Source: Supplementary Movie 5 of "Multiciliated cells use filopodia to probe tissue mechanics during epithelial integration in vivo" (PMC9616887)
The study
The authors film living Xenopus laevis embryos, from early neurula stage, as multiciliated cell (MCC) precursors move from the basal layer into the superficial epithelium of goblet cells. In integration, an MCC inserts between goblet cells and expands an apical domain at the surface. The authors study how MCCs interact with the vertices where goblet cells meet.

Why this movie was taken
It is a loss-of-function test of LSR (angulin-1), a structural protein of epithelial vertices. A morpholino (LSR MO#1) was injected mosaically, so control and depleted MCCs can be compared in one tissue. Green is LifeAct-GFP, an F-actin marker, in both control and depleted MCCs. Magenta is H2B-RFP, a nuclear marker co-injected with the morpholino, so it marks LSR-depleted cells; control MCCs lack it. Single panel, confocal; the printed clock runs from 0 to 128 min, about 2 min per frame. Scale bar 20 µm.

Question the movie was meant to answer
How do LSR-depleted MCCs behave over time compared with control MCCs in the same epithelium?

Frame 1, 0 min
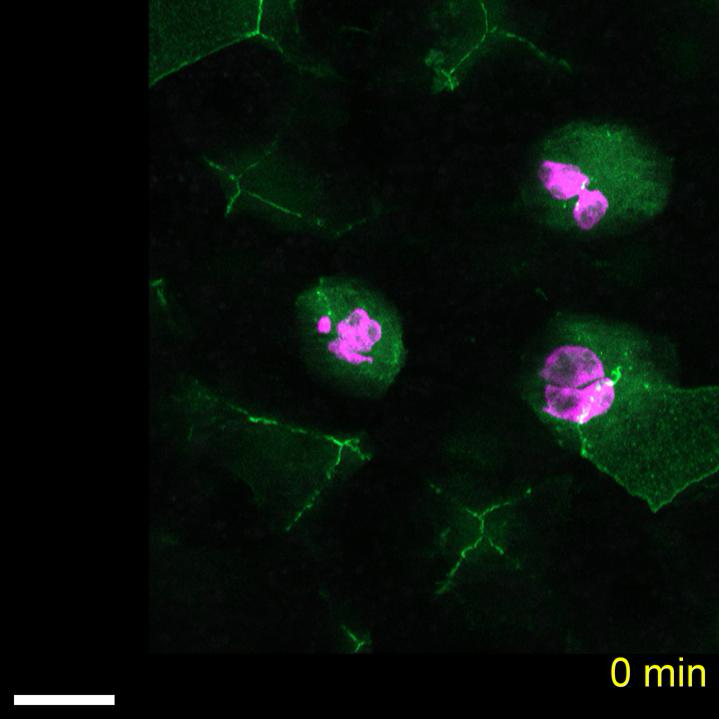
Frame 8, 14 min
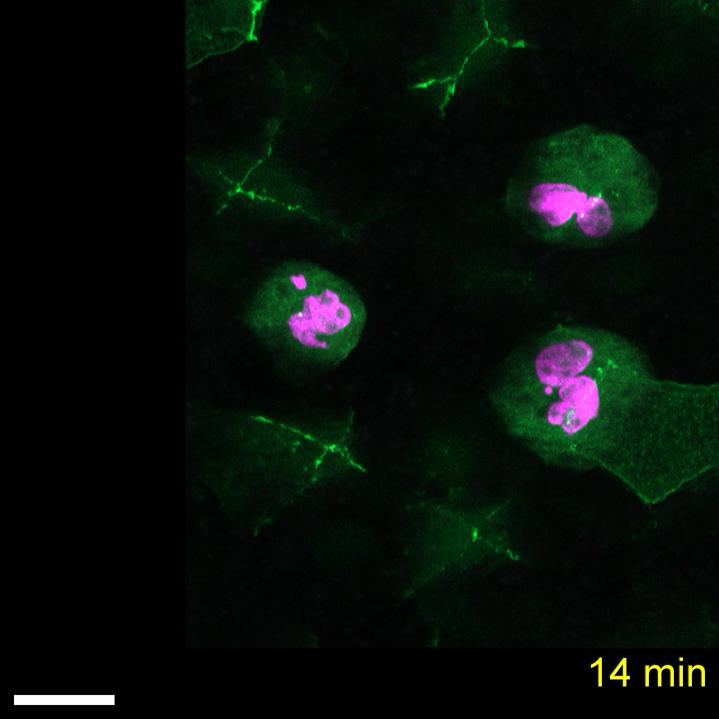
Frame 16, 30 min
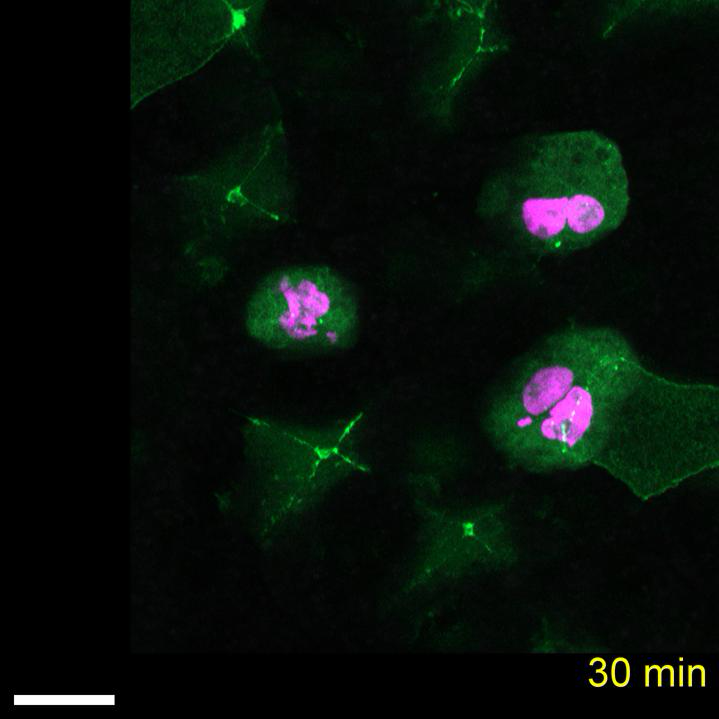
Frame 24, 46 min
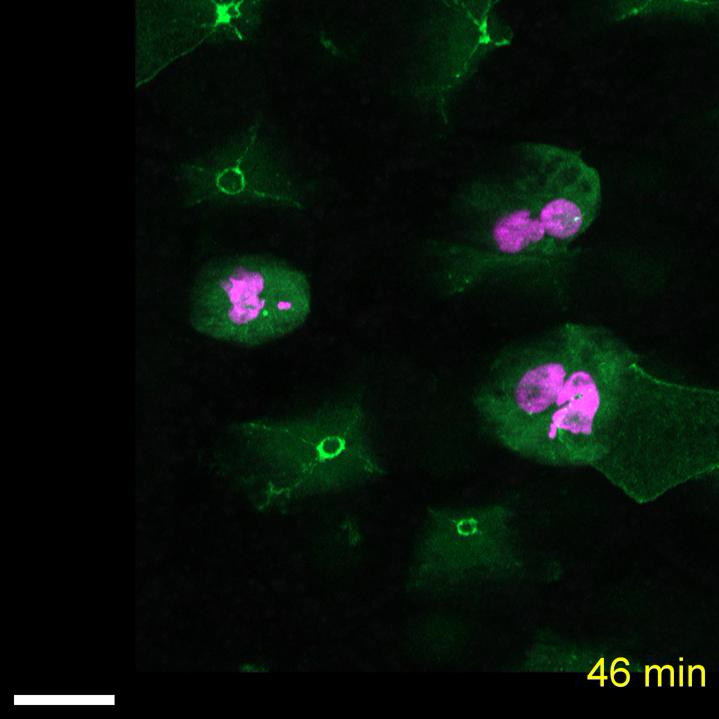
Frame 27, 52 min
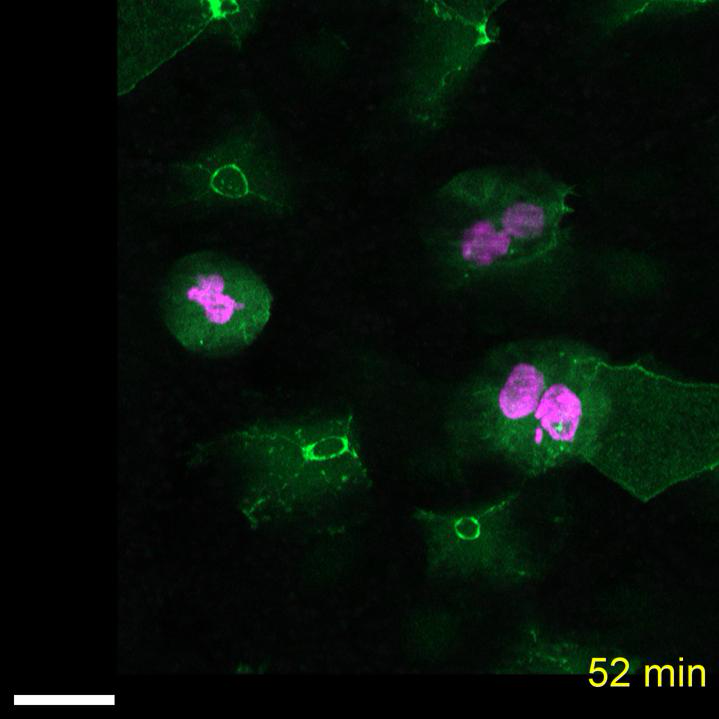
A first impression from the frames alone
Unanchored depleted MCCs travel tens of micrometres, largely toward the same side, past nearly fixed control MCCs. Seen: the upper cell travels roughly 75 µm past control rings and the leftmost also crosses several cell widths, while control hubs hold position. Early motion is largely shared in direction, with later divergence. The shifting blank margin suggests the image was stabilised and the control tissue moved the opposite way in raw coordinates. Inference: surface tissue may shear past uncoupled depleted cells, with active migration added. Dim H2B-RFP-negative, probably deep cells drift less, which argues against simple bulk sliding, but they may be anchored. LSR may thus act as a brake or capture device for an otherwise motile precursor.

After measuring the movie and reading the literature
Three undocked cells slide past docked neighbours
In one frog embryo, three of three multiciliated cell precursors lacking the corner protein LSR slid about 35 to 77 micrometres past docked normal cells in about two hours, but a normal cell that had not yet docked appeared to move as fast, so it is untested whether losing LSR causes the travel.

The tests that would tie this movement to LSR cannot be run here: no control-morpholino cell, no rescue, no deep-layer marker and no second LSR movie. What follows is a description of one embryo.

A multiciliated cell (MCC) precursor must find a corner between goblet cells, dock there and open a surface. In this movie 3 of 3 LSR-depleted precursors travel 77, about 61 and 34.5 µm, mainly left. Three of three tracked docked control MCCs move 6.6 to 8.7 µm in different directions. A stage or registration shift would move both together, so the relative motion is real. It is intermittent: two of the three had 28-minute windows of 3.5 µm or less. All three speed up at frames 25-33; later the upper cell runs while the leftmost halts.

Two of the first reader's supporting arguments fail. The growing margin means the surface tissue drifts left in raw coordinates, so the depleted cells overtake it in its own direction. And the dim blobs read as slow deep cells are probably goblet nuclei.

The fair comparison is with undocked control cells. One H2B-negative MCC that had not docked moves 20.6-22.1 µm left in 20 minutes and then stays, in 12 of 12 segmentation settings. It is dim and briefly looks double, so a swap of cells is possible. The paper also shows a control MCC passing several vertices before integrating (Movie 1). Lateral travel thus looks like ordinary pre-docking behaviour that these three cells never end.

Evidence goes against a general rule. Two other depleted cells, printed in Supplementary Figs 3c and 4a, stay near the same vertices for 22-28 minutes by eye. Filopodial F-actin is reduced after depletion, which does not favour filopodia-driven crawling. Two of the three cells fragment, so poor health is a confound. Whether the cells crawl or are carried by a moving deep layer is open; another study found deep ectoderm never overtakes the surface. If these cells lie beneath the sheet, as a mottled look suggests, they are an exception.

The source paper prints these cells at four times and says attachment may stabilise MCCs. What I read scores fate and F-actin, not travel. What is left as new is the measurement for three cells. That LSR captures an otherwise moving cell remains a hypothesis, at about 15%.

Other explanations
1. Shear between layers, about 28%. For: depleted cells move in the tissue's raw direction, share one burst, and the undocked control patch also goes left; active deep-layer migration was proposed (Morita 2012, as described in PMC5106510). Against: PMC9340557 reports deep cells never overtake superficial ones; the cells decouple after f40. No deep marker, so not excluded; may act with the leading explanation.
2. Sick or dying cells passively displaced, about 17%. For: the leftmost fragments at f63-65; the lower cell's nuclei shred at f58-61 and debris jumps between frames. Against: all three travel tens of µm before the fragmentation described here, and the upper is whole at f65.
3. Registration, re-centring or parallax artefact, about 3%. Against: docked cells in the same frames move under 9 µm; a uniform shift cannot separate them.
4. Extrusion and drift above the epithelium, about 2%. Late debris may do this. Against: the mottled upper cell looks seen through overlying cells, though a projection cannot prove depth.

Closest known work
PMC9616887 (source; opened by passages): nearest. Same: control MCCs move laterally before docking, and attachment is proposed to stabilise them. Left as new: the measured lateral travel of these three depleted cells relative to docked neighbours.
PMC9340557 (opened by passages): deep surface ectoderm in Xenopus neurulae moves with, and never overtakes, superficial cells. Here three undocked MCCs do overtake; our body axis and the cells' exact depth are unknown.
PMC5106510 (opened by passages): vertex model citing Morita 2012 for deep-cell migration; no MCCs or LSR in the passages read. Morita 2012 not opened (search a check did not return it).
Searches on LSR in MCC intercalation, MCC spacing and failed radial intercalation returned no such measurement; the index is partial.

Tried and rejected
Dim-blob linking: short tracks of mixed direction with possible swaps, not used as a deep-layer velocity. Template tracking of the undocked control and its single-frame speed were replaced by frame-averaged positions over 12 settings. Automatic nuclear tracking of the leftmost cell ends at f52; its late position is from a check. Opposite motion in raw coordinates rejected from the sign of the margin steps. An earlier claim that the undocked control outpaces the depleted cells is withdrawn: 21-22 µm in 20 min lies within the upper cell's 20-min range, maximum 28.2 µm. Movie 9 not tracked.

